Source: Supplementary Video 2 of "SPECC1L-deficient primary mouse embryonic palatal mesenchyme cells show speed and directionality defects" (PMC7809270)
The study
The authors culture primary mouse embryonic palatal mesenchyme (MEPM) cells, taken from the palatal shelves of E13.5 embryos, and use live imaging to test what the cytoskeletal protein SPECC1L does in their movement.

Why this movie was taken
It records spontaneous movement in an open two-dimensional culture, with no wound. Phase contrast, no fluorescent marker; grey levels show cell outlines only. Four panels: top row wild-type (WT), bottom row Specc1l cGT/ΔC510 compound heterozygous mutant (MUT); left column medium density, right column high density. The paper gives seeding densities of 100 (medium) and 300 (high) cells per mm2, and a 4x objective. The printed clock runs from 00:00 to 46:30; read as hours:minutes, this fits 280 frames at the stated 10 min interval. The methods mention 30 h of imaging for this assay, so the longer duration is taken from the clock. Scale bar 200 µm.

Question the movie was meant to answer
How do the cells move and arrange themselves relative to their neighbours over time, and does this depend on density or genotype?

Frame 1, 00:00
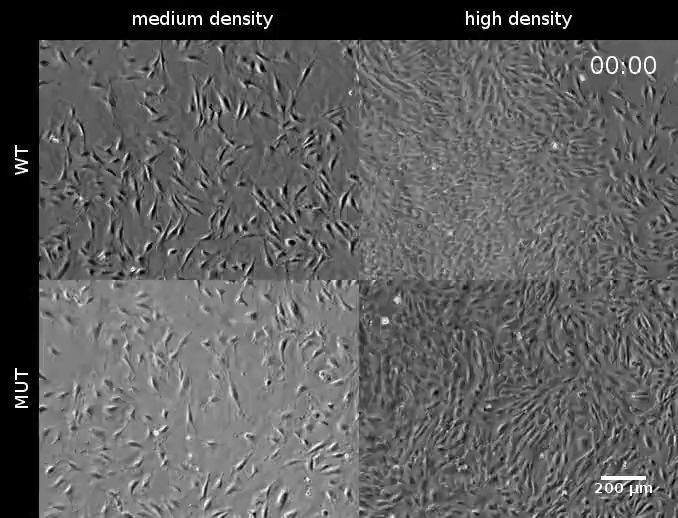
Palatal mesenchyme cells, mostly neural crest-derived, fill the embryonic palatal shelves, which must remodel and elevate before they fuse. Each cell crawls by actin-driven protrusion at its front and actomyosin contraction behind. In other spindle-shaped cells, repeated collisions turn neighbours parallel, so crowding alone can build aligned streams without an epithelium's continuous junctions. SPECC1L is known to associate with actin and microtubules, and its disruption is linked to clefting. The mutant may therefore change how cells move or how they respond to contact; with no wound to give direction, any order must come from the cells and their neighbours.

At the start, the medium-density cells are attached, spread and mostly spindle-shaped or bipolar, with bare substrate between them. WT cells already lie parallel in small groups, but orientation varies across the field; mutant cells look sparser and similarly mixed. At high density, cells touch on nearly all sides and already share orientation over many cell lengths, including a fan-like array in the mutant, so local alignment does not obviously require normal SPECC1L. The WT high-density culture is uneven, packed on one side and open on the other, so local crowding could confound a genotype comparison. One frame cannot reveal speed or persistence.

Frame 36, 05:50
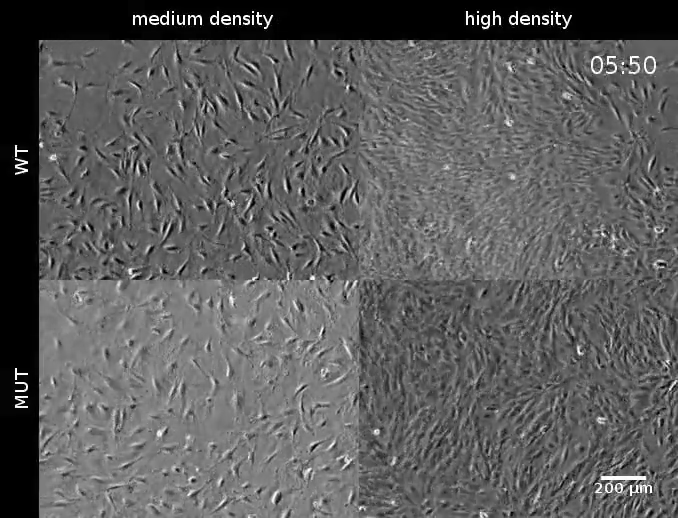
Individual cells are crawling and exchanging neighbours where there is free substrate, whereas crowded cells hold a shared orientation. Over almost six hours, the parallel WT group in the upper medium-density field shifts and loosens at its flank as cells crawl in and out, yet its core still points much the same way at 05:50. An early alignment can therefore outlast some turnover of its members even at this density. Medium-density mutant cells also reposition and change shape, including the long bipolar cells, without forming a common direction; they clearly remain motile, though speed cannot be judged by eye here.

At high density, the mutant fan changes in detail but its broad orientation largely persists, and WT cells still form curved swaths. Close packing probably favours sliding along neighbours' long axes over turning across them, so order can outlast individual contacts. Bright, rounded cells come and go in both dense cultures, some in pairs; many are probably dividing, though detached or dying cells can look similar. The WT open side remains incompletely filled, so the density confound stands.

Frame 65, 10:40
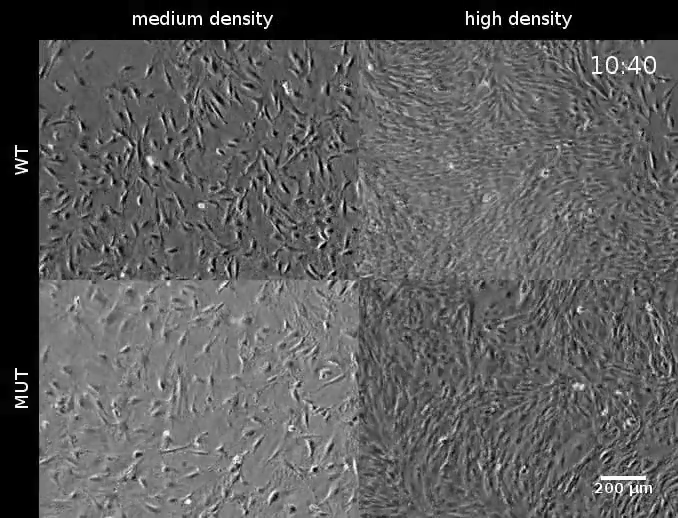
The WT high-density cells are now closing their open side. Most of the bare substrate there is covered, with a gap remaining toward the upper edge. Less than five hours of crawling into free space probably accounts for most of this, with division contributing. The density confound is therefore shrinking but not gone. Inside the sheet, WT spindles form clearer curved swaths, including a radiating array near the top, as expected if crowded neighbours keep steering each other parallel.

The mutant fan still holds its focus. At the upper edge of the dense mutant sheet, a smooth area about 200 µm across, already discernible around 07:00, becomes better outlined as spindles border it. It holds several dark, rounded bodies, so thin, flat cells probably cover at least part of it, and it is no evidence that mutant cells have lost cohesion.

At medium density, both genotypes keep reshuffling into small, differently oriented groups. Many rounded WT cells appear around 09:00 and are mostly gone within an hour, which fits mitotic rounding, though loose floating cells are also possible.

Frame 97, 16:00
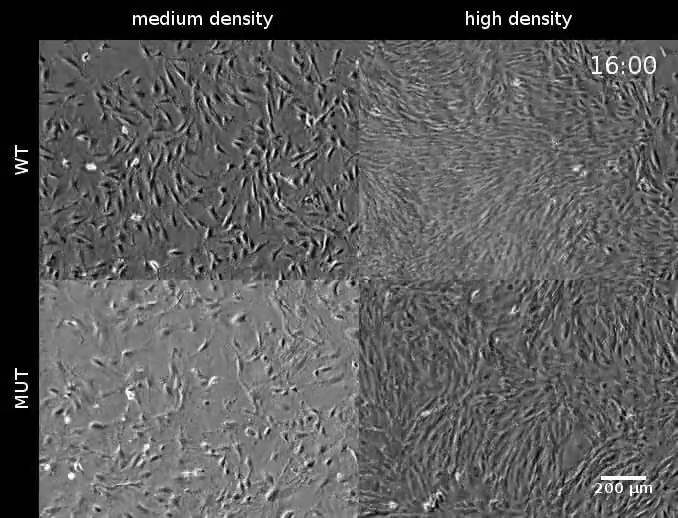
Medium-density WT cells are starting to build order that spans more neighbours. Near the middle of the field, mixed spindles gather by about 15:00 into two side-by-side groups of roughly parallel cells, with barer substrate around them. Repeated contacts probably turn cells side by side while they keep crawling, though how long these groups can last is untested. Medium-density mutant cells still change position and shape but remain scattered, many short or rounded, without comparable groups. They also leave more substrate open, so fewer collisions could explain this as well as loss of SPECC1L function.

At high density, mutant spindles cross part of the smooth area at their upper edge, which narrows but still holds a dark, rounded body, so it is not simply an open gap being refilled. Their fan persists and its swaths look more continuous. WT swaths also persist, but the radiating array near the top is less distinct, so the pattern is still being remodelled. On the formerly open WT side, cells form a steep bundle at an angle to the neighbouring sheet, and a small gap remains in the upper corner.

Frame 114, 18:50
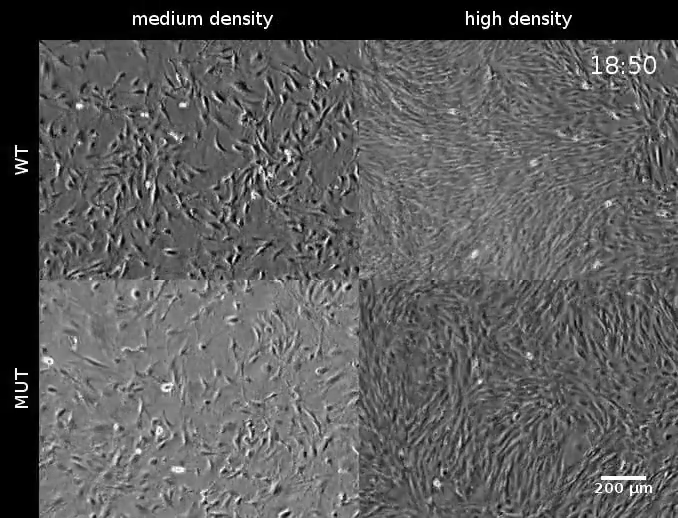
Medium-density WT cells are drawing together, so the two parallel groups become denser clusters with more bare substrate between them. By about 17:50 the right-hand group converges into a star, with spindles pointing toward a shared focus, while the left-hand group tightens into a steep bundle. By 18:50 both clusters remain, but their alignment is looser. Cells can therefore stay gathered while their order decays. Contact adhesion or mutual pulling through the substrate could gather them; chemical attraction is also possible, and phase contrast cannot separate these.

Medium-density mutant cells form a loose, similarly slanted group toward the upper right of their field, so they can still align locally, though with more open substrate around them and no comparable star.

At high density, the WT radiating array near the top is distinct again, so its earlier blurring was not loss. The steep WT bundle and the mutant fan also persist, despite scattered cells rounding up and disappearing from view, consistent with divisions that do not erase the surrounding order.

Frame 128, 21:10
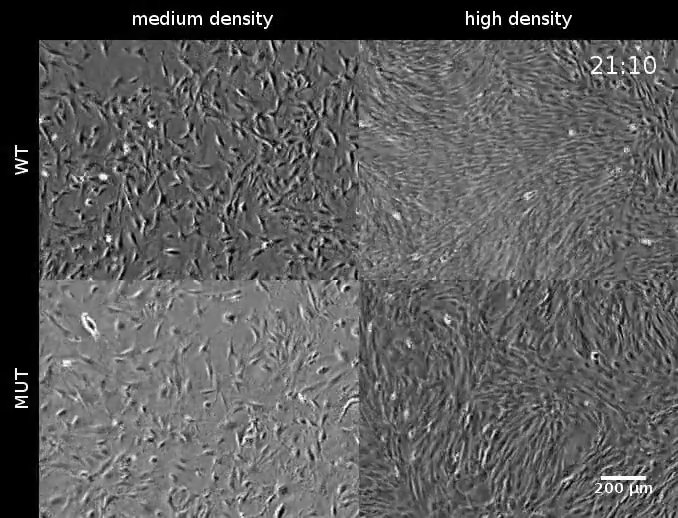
The medium-density WT clusters are loosening again, so gathering here is reversible. The left-hand group still shows a steep, fan-like core until about 20:50, but by 21:10 its spindles have spread and point in more varied directions. The right-hand group stretches into a steep file, then merges into a looser network that reaches toward the upper and lower right. Cells probably keep crawling out of contact as readily as they enter it, so any adhesion or mutual pulling is too weak to lock the clusters. Local alignment survives only as short rows, and bare substrate persists between them.

Medium-density mutant cells keep the loose group at upper right, but most others stay scattered, and lower density still confounds the comparison.

At high density, both genotypes retain their swaths. The mutant fan radiates clearly around its focus, as individual cells shift, which supports crowding as what stabilises order, without excluding a subtler SPECC1L effect.

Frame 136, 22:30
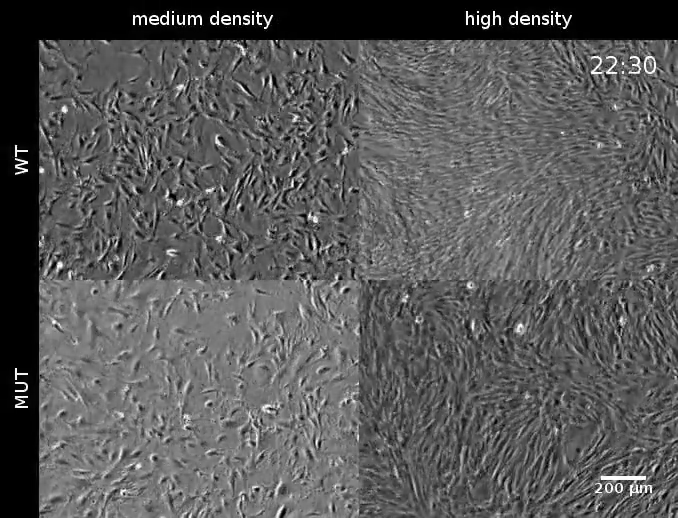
Medium-density WT cells are realigning soon after their clusters loosened, so order here keeps forming and decaying rather than building steadily. By about 21:40 to 21:50, spindles left of centre lie side by side in a steep group, while those right of centre form a slanted file. Both are still recognisable at 22:30, but they lean differently and are separated by a less ordered gap. Neighbours probably steer one another within reach of contact, while sparse contact between groups leaves their directions independent.

Medium-density mutant cells still change position and shape, keeping only loose, similarly slanted groups at the right. They can align locally, but lower density remains a sufficient explanation for their weaker order.

At high density, WT swaths and the mutant fan persist. A smooth patch about 150 µm across beside the fan carries one dark, nucleus-like body inside a faint, curved outline, so it is probably a single broad, flat cell rather than a gap in the sheet. Differently oriented mutant spindles pass along its sides, and it may act as an obstacle that keeps their directions apart.

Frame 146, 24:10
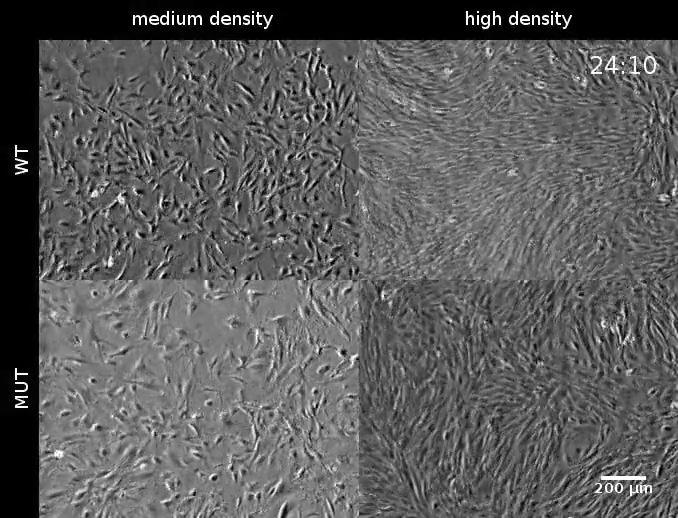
The dense cultures keep their architecture while individual cells turn over within it. The WT swaths and the mutant fan hold their directions as rounded cells appear and vanish within tens of minutes, so order still belongs to the neighbourhood rather than to any one cell. These look like divisions, but detaching cells remain possible. Beside the mutant fan, spindles curve around the broad, flat cell instead of crossing it, forming a partial ring by about 23:40 that is clear at 24:10, with the dark nucleus off-centre inside. Contact along the flat cell's edge probably bends the spindles, much as they turn parallel to one another.

Medium-density WT cells are losing the two distinct groups again: cells enter the gap between them, and the left-hand group becomes more mixed, while steep rows survive at the right. Contact-guided order there remains short-lived. Medium-density mutant cells keep only small parallel sets, so sparse contact still explains their weak order as well as genotype does.

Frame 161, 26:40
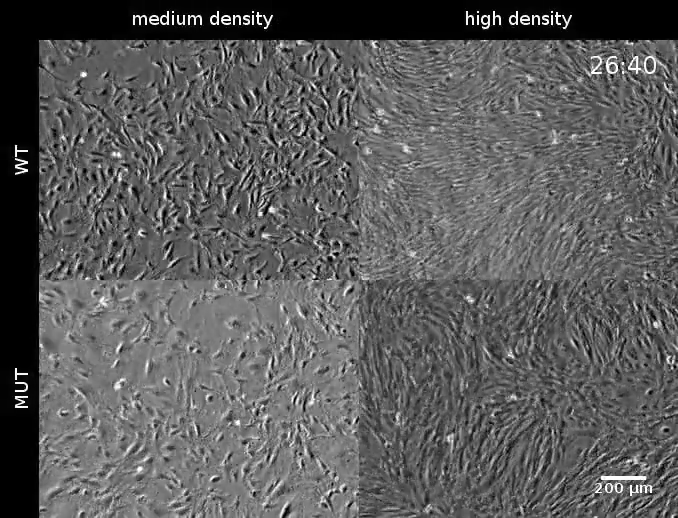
The dense mutant cells are remodelling the fan without losing it. Several bright, rounded cells appear near its focus around 25:00 to 25:20 and are mostly gone by 25:50, consistent with divisions, while the spindles below gather into a steep, arched swath. By 26:40 this swath runs along one side of the broad, flat cell, whose nucleus and outline remain while the curved spindles above it become less distinct. The flat cell therefore stays put as its neighbours change, which fits a slow obstacle that crawling spindles skirt.

Dense WT cells keep their broad swaths, and near the steep bundle they now splay toward it, making the boundary less abrupt; contact probably spreads orientation across this junction.

Medium-density WT cells have spread more evenly through the middle, replacing the two groups with smaller ones, including a compact slanted row right of centre that is clear by 25:50. Mutant cells at medium density stay scattered with short local rows, so the density confound stands.

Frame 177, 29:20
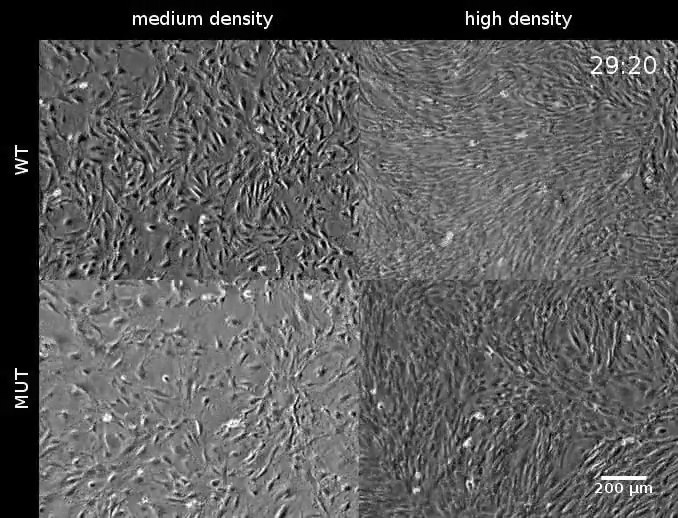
Medium-density mutant cells are now gathering into a larger arrangement than their earlier short rows. From about 28:00, cells right of centre draw into a branching, star-like network, and by 29:20 long spindles trail from its focus toward the lower left. This resembles the WT star at 17:50, so reduced SPECC1L function does not abolish gathering or local alignment; contact or mutual pulling through the substrate could again explain it. Much of the upper mutant field stays smooth, with scattered dark cell bodies that may belong to thin, flat cells, so fewer spindles meet there and the density confound remains.

Medium-density WT cells replace their slanted row with a steeper parallel group nearby. It assembles by about 28:00 to 28:30 and tightens by 29:20, although neighbouring groups still point elsewhere. Near the left edge, other WT spindles curve around a broad, flat cell roughly 150 µm across with a dark nucleus, so a wide, slow neighbour can also set local direction.

At high density, WT swaths and the steep bundle persist. In the mutant, the arched swath loosens and is less distinct, while a slanted file still runs toward the fan's focus. Rounded cells scattered below it may be dividing, but their role in this loosening is uncertain.

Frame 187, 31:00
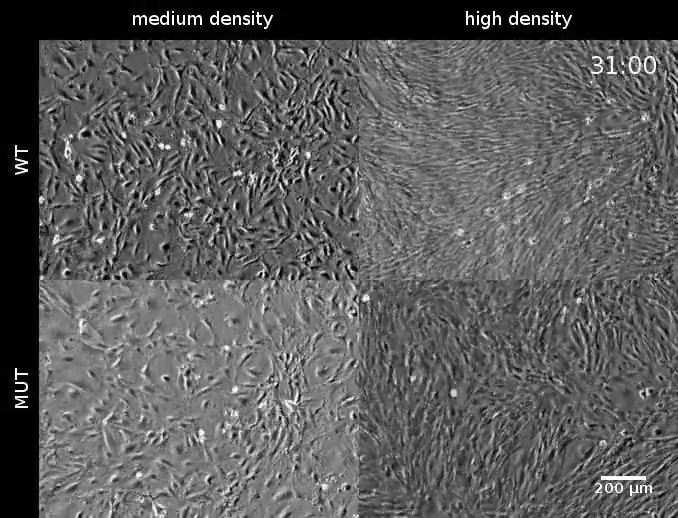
Some rounded cells at medium density now behave as dividing cells should, which strengthens the mitotic reading in both genotypes. In WT, one bright, elongated cell at 30:30 to 30:40 becomes two adjacent bright bodies by 31:00. In the upper mutant field, a bright body at 29:50 is round at 30:00, double at 30:10 and drawn out as flattening cells by 30:30, as expected of daughters respreading. A compact knot of bright cells appears at the right of the WT field by 30:10 and persists; clustered divisions, or dying or loose cells, could explain it.

Just below this knot, the steep WT group loosens into mixed directions by 31:00. Rounding may interrupt side-by-side contacts, but ordinary crawling would suffice.

The medium-density mutant star keeps its focus, with spindles still trailing to the lower left, so it has lasted about three hours. By 31:00 two broad, rounded cells flank the focus, and spindles funnel between them, so these may help to gather the stream. At high density, WT swaths and the mutant fan's broad direction persist despite scattered rounded cells.

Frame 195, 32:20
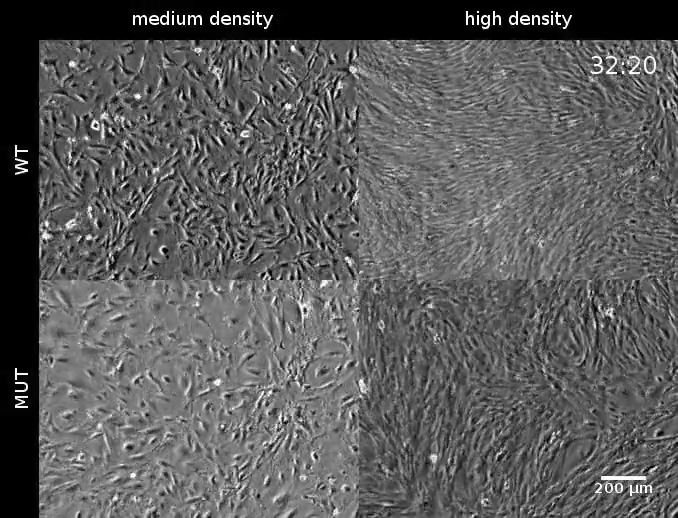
Medium-density WT cells are rebuilding order along the edge of a smooth area. By about 31:30 to 31:50, spindles left of centre line up end to end and side by side in a narrow slanted file, which still stands at 32:20. Cells there probably meet crawling neighbours on only one flank, so contact steers them along the edge. The smooth area holds a few compact bodies that barely move, so thin, flat cells may occupy part of it. The bright knot at the right dims while closely packed cells remain, favouring division and respreading over death.

Near the left edge, the broad, flat WT cell keeps its dark nucleus until 32:00, but by 32:10 an angular, bright body stands in its place with smooth ground around it. The cell has probably pulled in its edges within minutes, to divide, detach or die; no daughters are resolved. Other bright bodies nearby shift position, so some are loose cells or debris.

The medium-density mutant star loses its compact focus and draws out into a slanted stream toward the lower left, so gathering is reversible here too.

At high density, most rounded WT cells disappear from view within undisturbed swaths. Mutant cells at upper right curve from a steep group into a loop-like array, so dense order can still bend locally.

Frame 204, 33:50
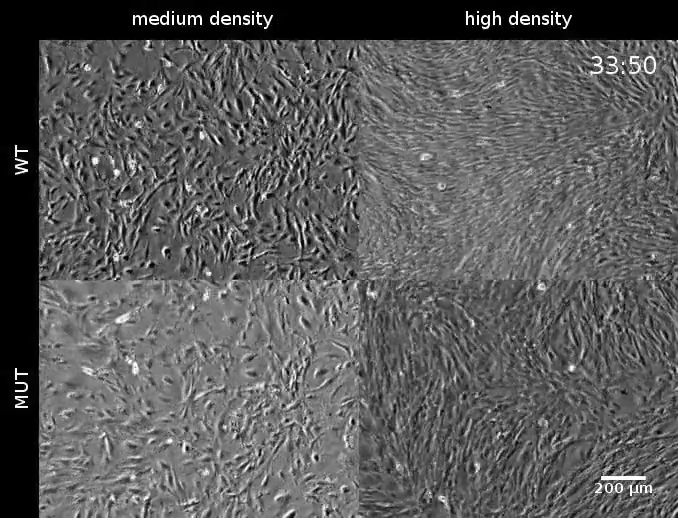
Dense mutant cells are straightening out the loop-like array at their upper right. It is still recognisable at 33:00, but by 33:50 the spindles there form a more open, slanted swath, so this tight curve lasted only an hour or two while the larger fan endured. Stiff, elongated cells probably tolerate gentle bends better than tight turns, though neighbours sliding out of the loop would look the same.

Dense WT cells round up in a scattered group on the left from about 32:40 to 33:20, and most are gone from view by 33:40 with the swath unbroken. This fits division within a stable neighbourhood, but loose cells passing over are possible.

Medium-density WT cells loosen the slanted file beside the smooth area into a shorter, curved row, while a slanted parallel group gathers right of centre. The edge therefore guides alignment only briefly. By 33:30 the ground left by the retracted flat cell near the left edge is open, and no daughters spread across it, which makes detachment or death more likely than division. The mutant stream at medium density also disperses into short local rows, and its sparseness still confounds genotype.

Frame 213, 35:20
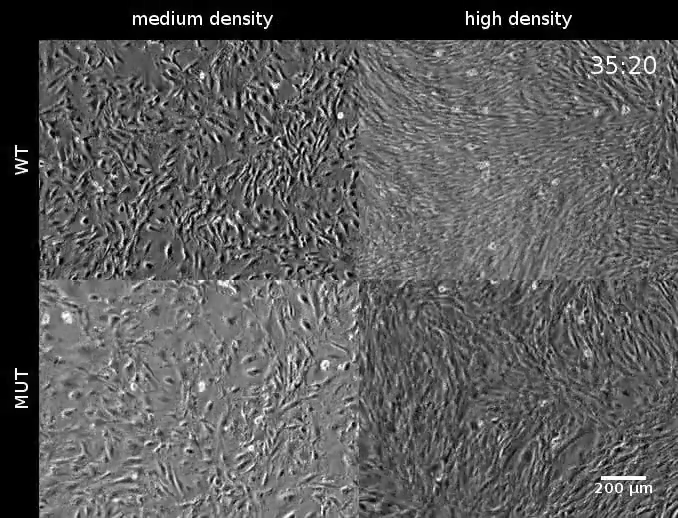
Medium-density WT cells briefly encircle a small bare patch near the left of their field and then lose the arrangement. Curved and rounded cells outline a ring roughly 100 µm across at about 34:00, still visible at 35:00, but by 35:20 spindles of mixed direction occupy the area. Bright cells on its rim dwindle over the same hour, so division and respreading may help fill the patch, though crawling alone could do it. Right of centre, the slanted parallel group becomes more compact, while the file to its left loosens.

Medium-density mutant cells also gather into a short, steep row right of centre, so contact alignment can form again after dispersal. Bright bodies at their upper left appear abruptly by 34:40 and stay bright, so loose cells are as likely as division.

Dense WT cells round up in scattered groups around 34:40 to 35:00, and most are no longer bright by 35:20 within intact swaths. In the dense mutant, cells in the middle of the fan change direction, while the swath at lower right, the steep left swath and the broad, flat cell between them persist. Remodelling is thus concentrated where differently oriented swaths meet.

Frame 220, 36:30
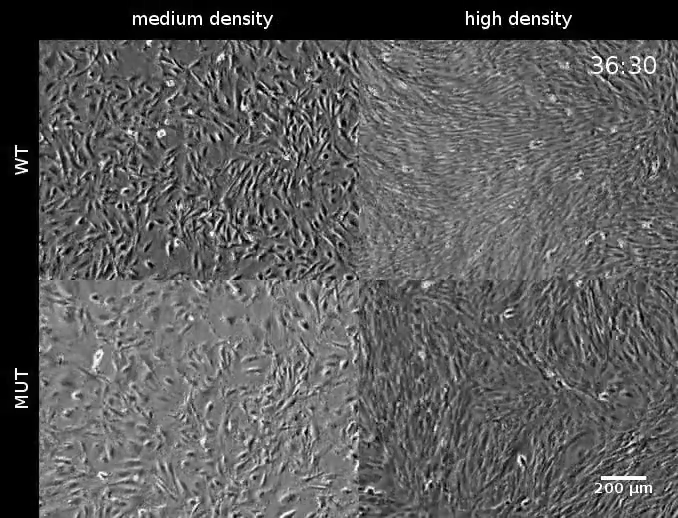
Medium-density WT cells are again turning mixed neighbours into parallel sets within about an hour. Near the left edge, spindles that pointed in varied directions at 35:20 form a short, steep row by 36:00, and near the middle a slanted group is distinct by 36:00 and still holds at 36:30. Both probably arise by contact between crawling cells, but they lean differently, so each direction remains local.

Medium-density mutant cells keep short rows at the right. The two bright bodies at their upper left come together by 35:30 and are gone by 36:00, the reverse of division, so they were probably loose cells or debris. Another rounded body appears nearby at 36:10 and elongates in place by 36:20, which could be division, but no daughters are resolved.

Dense mutant cells sharpen a narrow, slanted file between differently oriented swaths, perhaps because boundary cells are guided along the seam. Their left swath, and the dense WT swaths, persist as rounded cells come and go.

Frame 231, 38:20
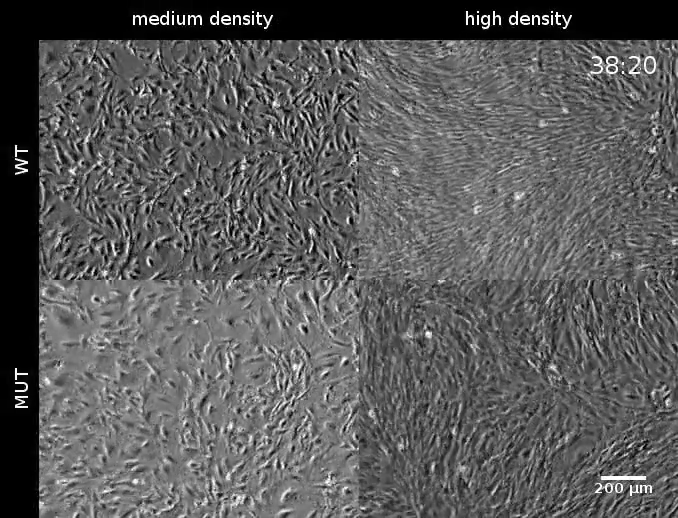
Dense mutant cells are dissolving the narrow file along the seam between their swaths. It stays sharp until about 37:20, shortens by 38:00, and by 38:20 only a broken upper part is clear, with cells of either side grading into it. Any guidance along that seam was therefore temporary, while the steep left swath beside it persists. Rounded cells gather within that swath around 37:10 to 37:40 and are mostly gone by 38:00 without disrupting it, consistent with division. Dense WT swaths also hold.

Medium-density WT cells lose the slanted group near the middle by about 37:20 to 38:00, as neighbours slide and turn out of line. Toward the lower left, spindles instead form a curved stream by 38:00 that remains at 38:20. Bright, rounded cells nearby appear and mostly disappear within about an hour, so respreading daughters may contribute cells, though crawling would suffice.

Medium-density mutant cells tighten their row right of centre into a steep, compact group by 38:20, again showing local gathering despite sparse surroundings.

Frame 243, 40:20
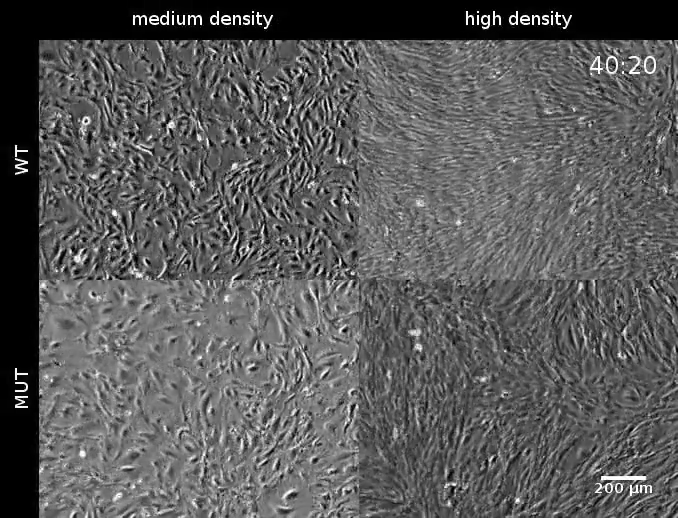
Medium-density WT cells are shifting their local order again: the curved stream at the lower left holds until about 39:20, then breaks into mixed directions by 40:20. Meanwhile, spindles just right of centre tighten into a slanted group, clear by 40:00 and still present at 40:20. Contact probably aligns cells as they crawl past one another, but too few neighbours surround them to hold a direction.

At the upper left of that field, a flat cell occupies a gap from about 39:20, and by 40:20 a bright, rounded cell sits there, consistent with entry into mitosis, though a loose cell could have settled there.

Medium-density mutant cells loosen their compact row into a more open group. One rounded cell at the left at 39:20 looks elongated by 39:40 and is no longer bright by 40:00, possibly a division.

Dense mutant cells have lost the remaining seam file, leaving a broader zone of intermediate directions, while their left swath persists. Dense WT swaths still splay toward the steep bundle.

